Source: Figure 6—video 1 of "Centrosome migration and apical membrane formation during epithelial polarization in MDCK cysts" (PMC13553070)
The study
The authors grow single MDCK (dog kidney epithelial) cells in Matrigel or in suspension and film or stain them as they become two-cell groups. They ask how centrosome position, apical membrane proteins and polarity regulators relate to one another.

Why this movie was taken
Most doublets in the study arise by division of one cell. Here the doublet formed when two separate cells came into contact in Matrigel, without division. For the related stained samples, cells were held in S phase with aphidicolin and released, to exclude division; the caption does not say whether this filmed doublet was treated the same way. EGFP-Gp135 (green) marks an apical membrane protein, PACT-mKO1 (magenta) marks centrosomes, and SiR-DNA (cyan) marks nuclei. Single panel, a 3D confocal view with a box outline drawn by the software. Clock in hours:minutes, 00:00 being the start of imaging, running to 03:00. The methods give 5 min intervals and 0.5 µm z steps for imaging in Matrigel. Scale bar 10 µm.

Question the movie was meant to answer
In a doublet made by aggregation, where are Gp135 and the centrosomes, and does either change position over time?

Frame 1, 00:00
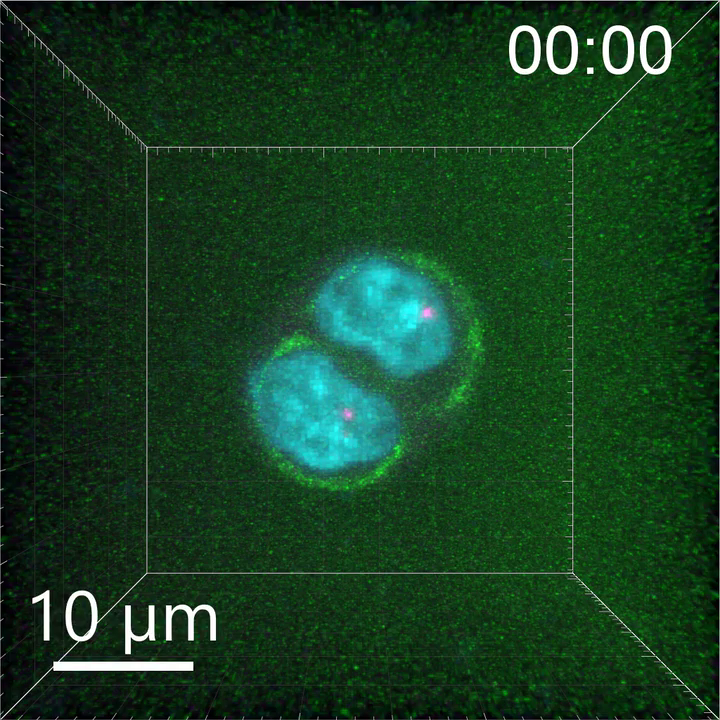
These two MDCK cells have met by contact rather than by dividing, and they still wear their apical protein on the outside. Gp135 (podocalyxin) is a transmembrane sialomucin that marks apical membrane. In MDCK doublets made by division, earlier work shows Gp135 starting on the matrix-facing surface, being internalised, and being delivered in vesicles to an initiation site at the cell-cell contact, where the lumen opens (PMC11609601). The midbody left by cytokinesis helps mark that site (PMC4976216). Division is not essential everywhere: in division-blocked mouse embryonic stem cell doublets, centrosomes and PAR-3 still centre on the contact, with E-cadherin placing the PAR-3 site (PMC9753465). Aggregated cells share no midbody, so this doublet tests whether contact alone can reorient centrosomes and Gp135 in MDCK cells.

At this point the doublet has not inverted its polarity. Gp135 lines the free surfaces as uneven arcs, clearest on the far side of each cell and at the edges flanking the contact, with no comparable band between the cells. Both nuclei are in interphase, with smooth outlines and textured chromatin, and they sit close to the contact. Both PACT-marked centrosomes project over their nuclei, so their depths are uncertain; that of the upper cell lies toward a lateral flank of its nucleus, away from the contact. Neither centrosome is at the contact. How long the cells have been touching is unknown.

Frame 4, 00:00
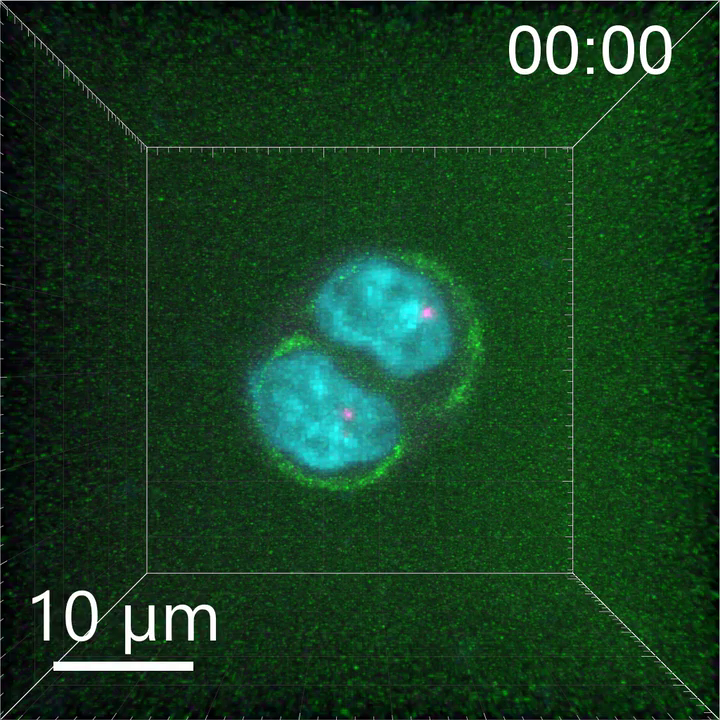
The doublet has not changed, because no biological time has passed: the clock still reads 00:00 and this is the same moment held on screen. It therefore cannot show whether Gp135 or the centrosomes are stable. The starting state stands, with Gp135 on the free surfaces and neither centrosome at the contact.

One detail can be added. The lower cell has a much fainter PACT spot about 1.4 µm from its bright one. This could be the second centriole of a slightly separated pair, a duplicated centrosome lying at another depth, or a small pericentriolar aggregate of the PACT reporter. One time point cannot distinguish these, so the spot does not establish the cell's cycle stage beyond the interphase nucleus already noted.

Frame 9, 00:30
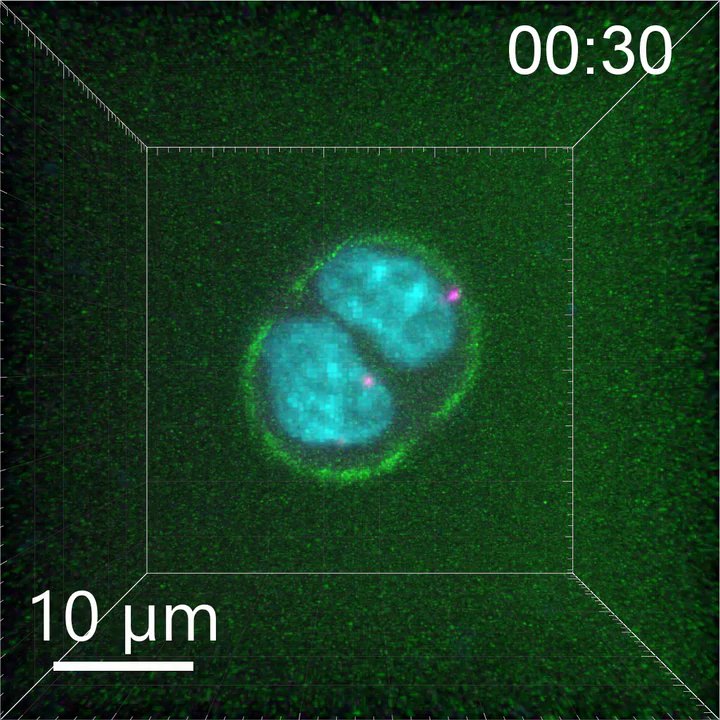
The two cells are pressing into a more compact doublet without yet inverting their polarity. Their nuclei lie closer across the contact, and the notch between the cells has become shallower, probably because cadherin adhesion and cortical tension are spreading the contact. Gp135 still follows the free surfaces, now as a more continuous rim, and no band has formed between the cells. The lower nucleus has shifted toward the neighbour, leaving more cytoplasm beneath the outer Gp135.

The centrosomes are behaving differently. The upper one has moved about 2 µm to the outer edge of its nucleus, close to the Gp135-bearing surface. The lower cell's bright PACT spot now projects onto the contact-facing edge of its nucleus, although much of that shift accompanies the nucleus and rotation could contribute. If the fainter spot is the same one as before, the two are now nearly 5 µm apart, which weakens the idea of a tight centriole pair; a separated centrosome or a PACT aggregate remains possible.

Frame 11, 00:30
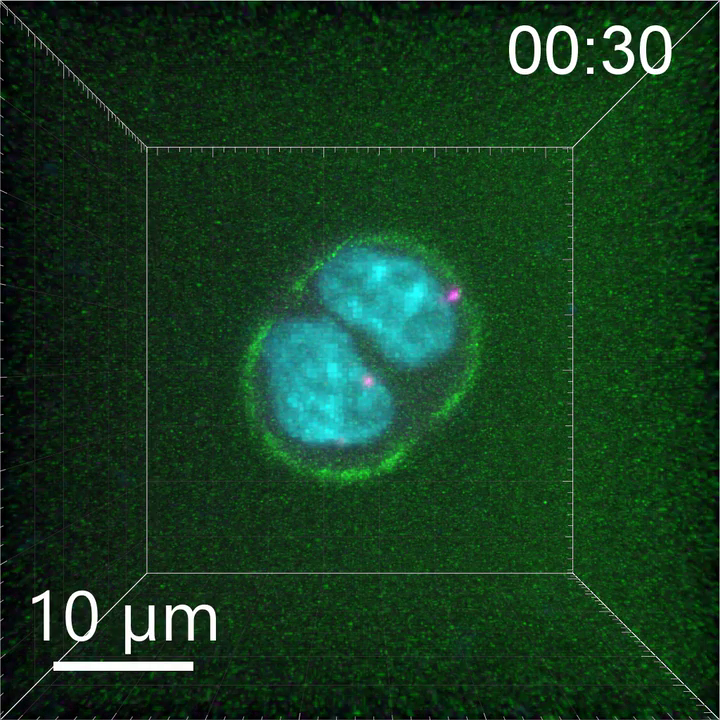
The doublet has not changed, because the clock still reads 00:30 and this is the same moment held on screen. It says nothing new about how stable Gp135 or the centrosomes are.

The held view does refine the Gp135 pattern. The rim is interrupted where the two cells meet, on both sides of the contact, so each cell keeps its own outer cap of Gp135 and "more continuous" applies only within each cap. The contact margins may already be excluding apical protein, as cadherin-based junctions do in other epithelia, but no junction marker is shown, and thin or tilted membrane there could also look dim.

In the upper cell, the strongest Gp135 lies toward one contact margin, while the rim beside the centrosome is faint. At this moment, then, being near the centrosome does not go with the densest Gp135 at the surface.

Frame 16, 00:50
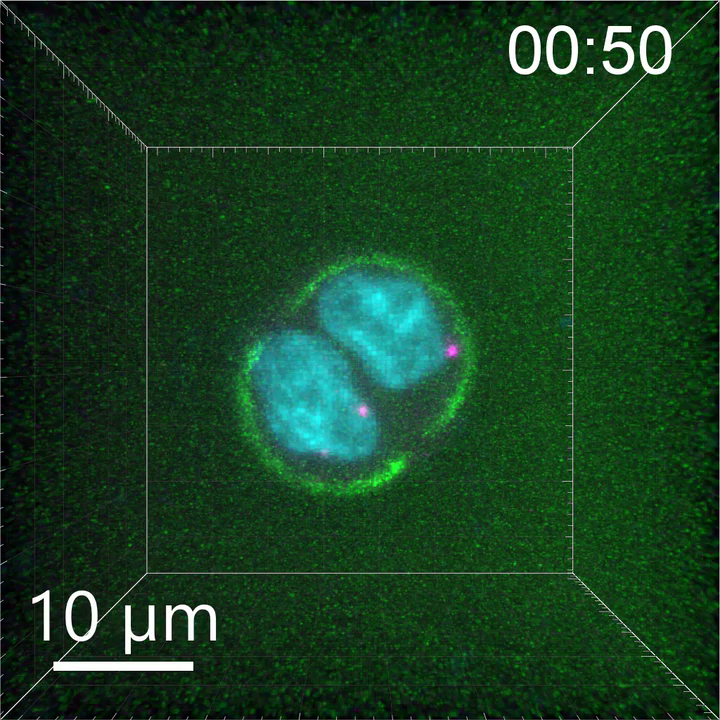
The centrosomes are moving ahead of the apical protein. In the upper cell, the PACT-marked centrosome has travelled about 4 µm toward one contact margin, along the outer flank of its nucleus. Roughly 1.4 µm of that is drift of the whole doublet, which leaves about 2.5 to 3 µm of movement relative to the nucleus and cell outline. The gaps between the Gp135 caps have barely turned, so rotation of the whole doublet is an unlikely cause. Dynein pulling on microtubules could reposition the centrosome, although the nucleus may also be rolling, and the path taken over these 20 unseen minutes is unknown. The lower cell's bright spot still projects onto the contact-facing nuclear edge, while its faint spot has moved with the nucleus, still about 4 µm away.

Gp135 has not followed: both outer caps persist and no band lies at the contact. The lower cell's cap has become about twice as bright at its end beside the same contact margin. This could be local clustering or membrane folding as the contact spreads, or flow along the surface; it is not evidence of internalisation.

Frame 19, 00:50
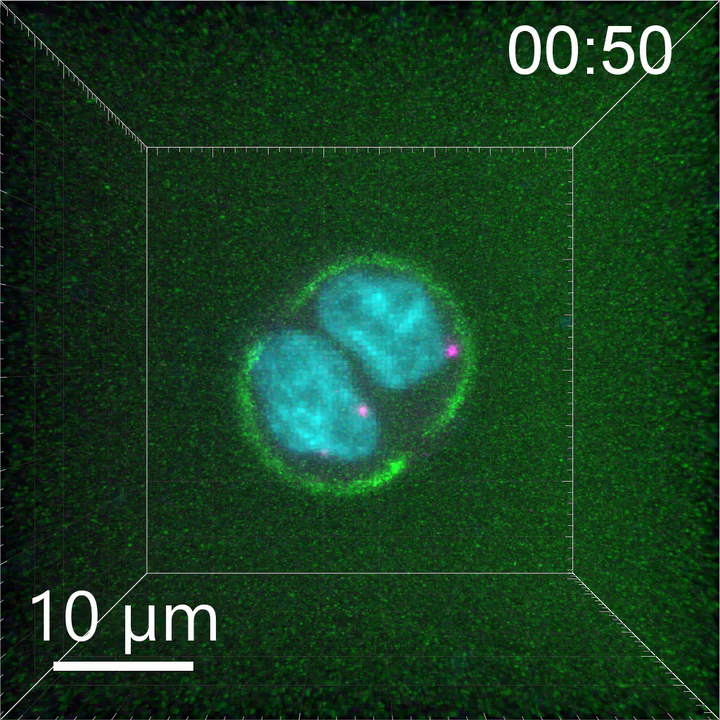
The doublet has not changed, because the clock still reads 00:50 and this is the same moment held on screen. It adds no evidence about how fast the centrosomes or Gp135 move.

The held view does show that both cells are lopsided toward the same contact margin. The upper nucleus leaves a wedge of nucleus-free cytoplasm there, both bright PACT spots lie on the side of their nuclei toward it, and the denser ends of both Gp135 caps flank it. The cells may be sharing a cue from the contact, but crowding by the nuclei or chance could give the same arrangement in a single doublet.

That cytoplasm holds no Gp135 cluster that stands out from the speckle. Any vesicles carrying Gp135 inward are therefore too few or too dim to detect here, and the visible pool remains at the outer surface.

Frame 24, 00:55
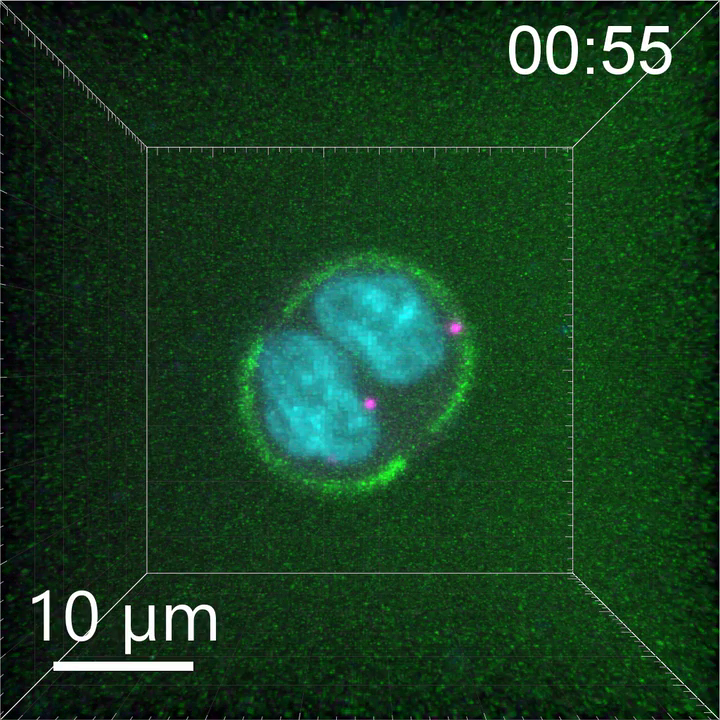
The two centrosomes are now moving differently, so the doublet shows no coordinated, one-way migration yet. The upper cell's PACT-marked centrosome has gone back about 1.6 µm along the outer flank of its nucleus, away from the contact margin it had been approaching, and lies close beneath the Gp135-bearing surface. Its nucleus moved much less. Microtubule forces that are not yet balanced toward one side could cause this wandering, though nuclear rolling could contribute. The reversal weakens the earlier suggestion that both cells share a cue from that margin.

The lower cell's bright centrosome has shifted about 0.7 µm toward the neighbour and now sits at the edge of its nucleus, facing the contact and the nucleus-free cytoplasm. A step this small could be jitter, but the nuclear edge did not follow it.

Gp135 stays in both outer caps, including the dense end beside the contact margin, and no band has formed between the cells.

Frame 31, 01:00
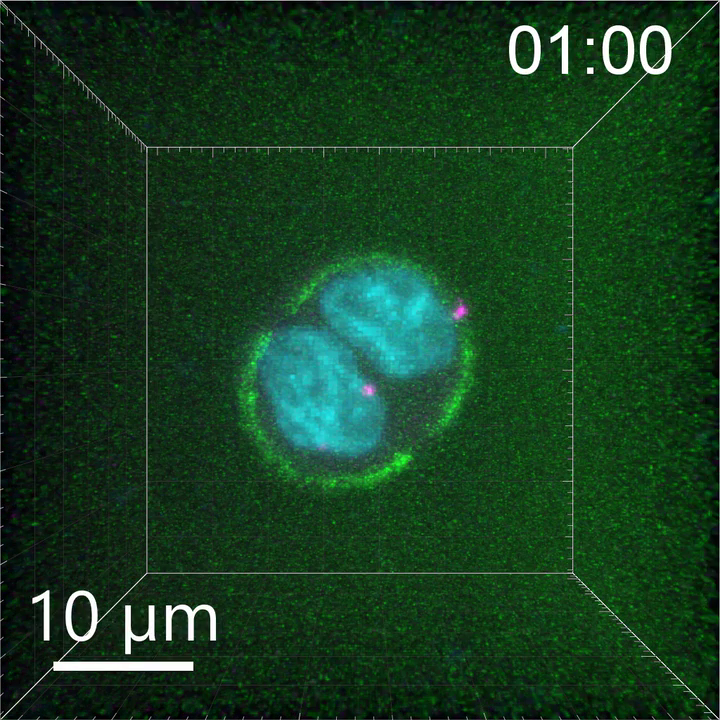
Both centrosomes have now moved away from the nucleus-free cytoplasm beside the contact margin, while the Gp135 caps stay almost fixed. The upper cell's PACT-marked centrosome has gone back a further 1.2 µm or so, undoing most of its earlier approach, and now lies at the faint outer rim. Its nucleus shifted less, about 0.8 µm. The spot looks elongated, perhaps two centrioles becoming resolvable, but movement during the z-scan could also stretch it.

In the lower cell, the bright centrosome moved about 1 µm along the contact and again projects over the nuclear edge, so its earlier step toward the neighbour was probably jitter. The faint spot moved a similar distance and the chromatin pattern changed, which fits the nucleus rolling with its attached structures inside a steady cortex.

Gp135 remains outside, with no band at the contact, and the lower cap's dense end is slightly thinner. Centrosome mobility alone is not yet relocating apical protein.

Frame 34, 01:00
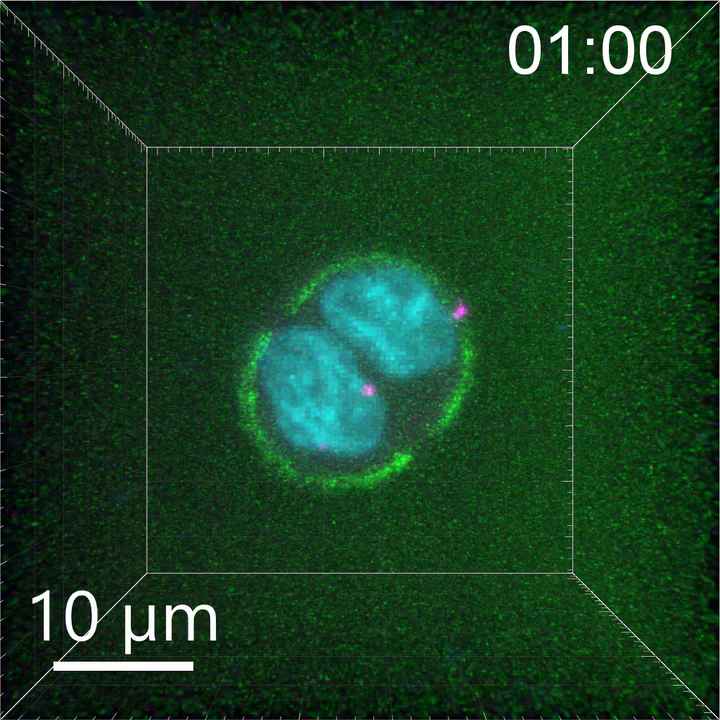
The doublet has not changed, because the clock still reads 01:00 and this is the same moment held on screen. It adds nothing about whether the centrosomes have stopped moving or the Gp135 caps are stable.

The held view does clarify where the upper cell's centrosome lies. The PACT signal sits at the line of the outer rim, where the nucleus almost reaches the cell surface and Gp135 is faint, with stronger Gp135 further along toward the contact margin. In polarised MDCK cells, the centrosome commonly lies beneath the apical membrane, so this one may be close to the cortex of the still-outward apical surface. The nucleus may equally have pushed it there, and depth in this 3D view could exaggerate how far out it lies. The two cells are therefore mismatched after an hour: one centrosome is peripheral and the other projects near the contact, while both keep Gp135 outside.

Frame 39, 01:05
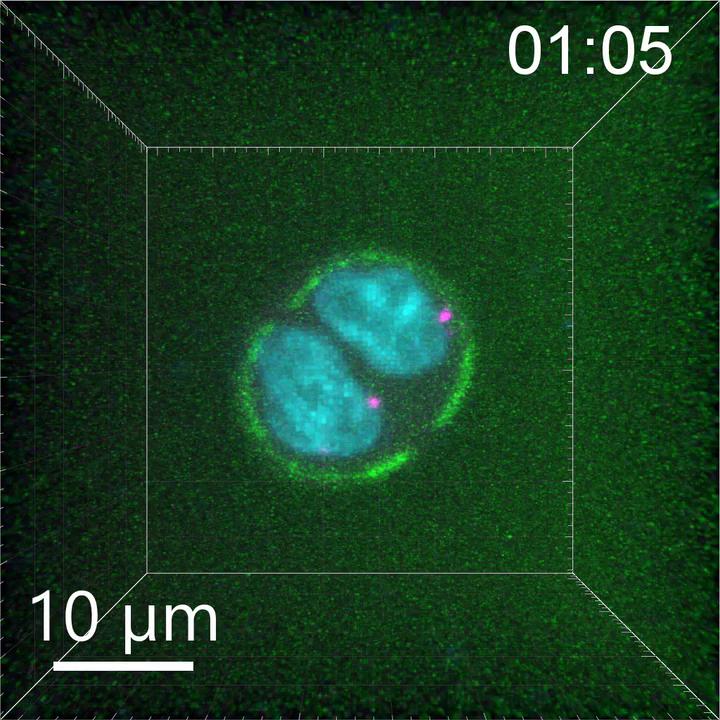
The upper cell's centrosome has come off the outer surface, so its position at the cortex was not a stable attachment. The PACT spot moved about 1 µm inward and now sits against the outer edge of its nucleus, inside the faint Gp135 rim. The nucleus retreated from the rim by roughly half that, so the centrosome was partly carried along, probably through its links to the nuclear envelope. A dim PACT spot is now resolved about 1.2 µm from the bright one, which strengthens the idea of two centrioles coming apart.

The lower cell's bright spot moved about 1 µm back along the contact to the nuclear edge facing the nucleus-free cytoplasm, near where it was at 00:55, while its faint spot moved less. Both steps are within the range of the earlier back-and-forth movements, so they do not establish directed migration.

Gp135 stays in both outer caps, still dense at the lower cap's end beside the contact margin, with no band between the cells.

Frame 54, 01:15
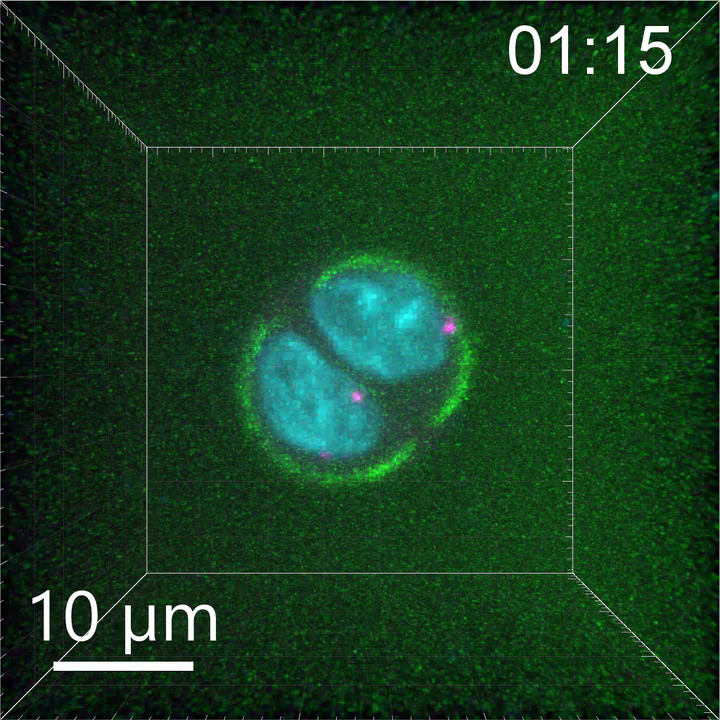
The lower cell's centrosome is still moving back and forth along the contact, without settling at a site where a lumen could start. Its bright PACT spot moved about 1.7 µm away from the nucleus-free cytoplasm by 01:10, then returned about half of that, and now projects over the contact-facing part of its nucleus. The faint spot and lower nuclear edge barely followed, so rolling of the nucleus alone does not explain this step; uneven microtubule forces probably contribute.

The upper centrosome stays on the outer side. It projected just inside the nuclear edge at 01:10, with its dim companion about 1.4 µm away on the rim side, then returned to the outer rim, where the two can no longer be resolved. That return supports a lasting outward bias, although not a fixed cortical anchor. The companion has changed sides since 01:05, as a mobile second centriole would.

Gp135 still caps both free surfaces, with no band at the contact. The lower cap's dense end is dimmer and more spread out, and the gap at the opposite contact margin has widened from about 3 to 5 µm. Spreading along the membrane or tilting of the doublet could explain both; no internal Gp135 accumulation appears.

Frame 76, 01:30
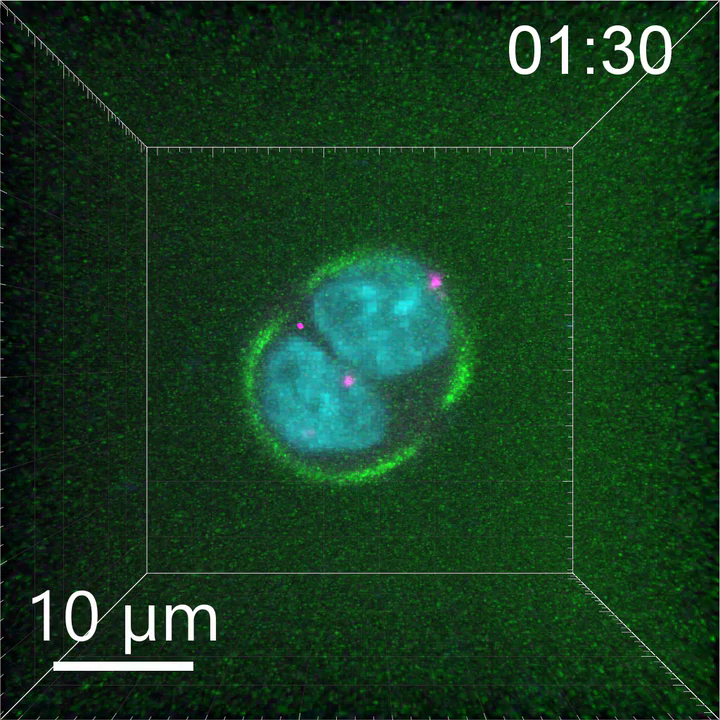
The upper cell's centrosome is moving around the outside of its nucleus rather than toward the neighbour, while Gp135 stays in both outer caps. Its PACT spot dipped about 1 µm inward by 01:20, then jumped nearly 3 µm along the outer flank by 01:25, away from the nucleus-free cytoplasm, and continued slightly by 01:30. The bright chromatin foci shifted under 1 µm, so nuclear rolling explains little; dynein pulling from the cortex is a plausible driver. The dim companion is resolved again from 01:20 and keeps within about 1.3 µm through the jump, so the two travel together like a loosely linked centriole pair.

The lower centrosome moved about 1 µm and projects between the nuclei. A sharp PACT spot appears at the opposite contact margin only at 01:30; it may be an aggregate or debris, so I would not call it a centrosome yet.

The Gp135-poor gap beside the nucleus-free cytoplasm widened from roughly 2.6 to 3.9 µm, as the upper cap's end at that margin drew back and brightened. Exclusion near the spreading contact or doublet tilt could cause this. No band forms between the cells.

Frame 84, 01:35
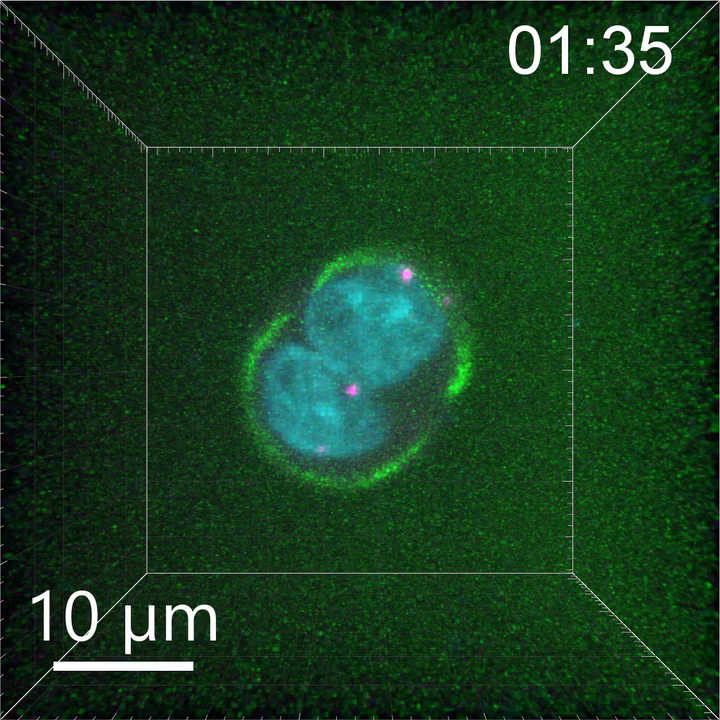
The upper cell's centrosome has moved to nearly the opposite side of its nucleus from the neighbour, so contact is not drawing it inward. Its bright PACT spot shifted about 2 µm farther along the outer flank, while the chromatin foci moved only about 1 µm and toward the neighbour, so the nucleus did not simply carry it. The dim spot stayed near the rim and is now about 3.4 µm away, so the two are no longer a tight centriole pair. They could be centrioles that have lost their linker, or a centrosome and a PACT aggregate.

The lower centrosome moved only about 0.7 µm and still projects between the nuclei, which now overlap in this view as the upper nucleus has advanced toward the neighbour. Where they overlap, nuclear signal would hide faint Gp135, so only the nucleus-free part of the contact can still be read. The sharp PACT spot at the opposite contact margin has vanished, consistent with debris or a transient aggregate. Gp135 still caps both outer surfaces, and the gaps between the caps are almost unchanged, so apical protein is not following the mobile centrosomes.

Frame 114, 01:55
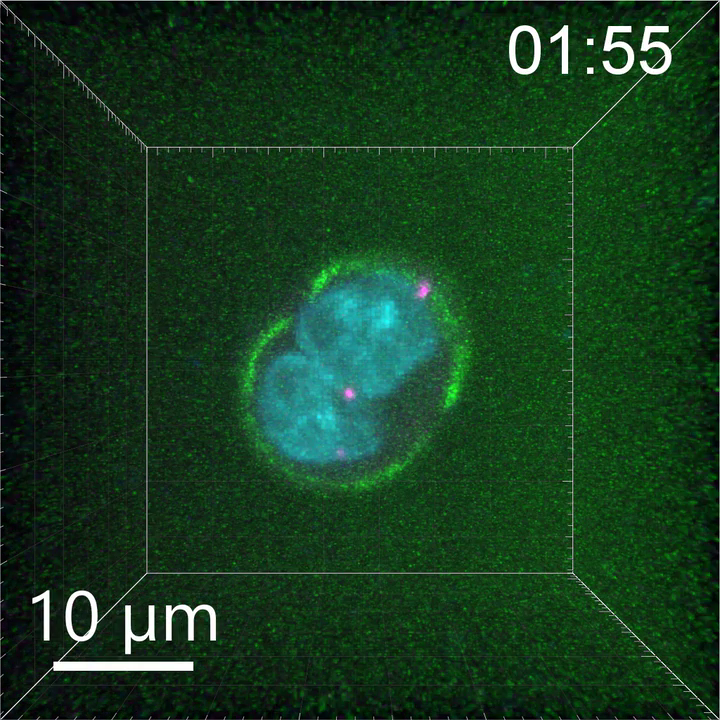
The two cells keep mismatched centrosomes: one is now quiet near the contact while the other still roams the outer cortex. The lower cell's bright PACT spot stayed within about 0.5 µm for 20 minutes, projecting between the nuclei, unlike its earlier micrometre swings. Balanced microtubule forces or confinement between the nuclei could hold it there, but its depth is still unknown. Its faint companion drifted about 1.4 µm along the outer nuclear edge.

In the upper cell, the bright spot moved out to the rim by 01:45, slid nearly 2 µm along it toward the nucleus-free side by 01:50, then dipped inward. During that slide the chromatin foci moved only about 0.3 µm, so the nucleus did not carry it. The dim spot came within 2 µm and then could no longer be resolved, leaving a broader bright one. That favours a centriole pair that loosens and re-gathers over permanent linker loss, though overlap in projection or fading remains possible.

Gp135 stays in both outer caps, with no band visible in the open part of the contact, so a centrosome resting near it has not drawn in detectable apical protein.

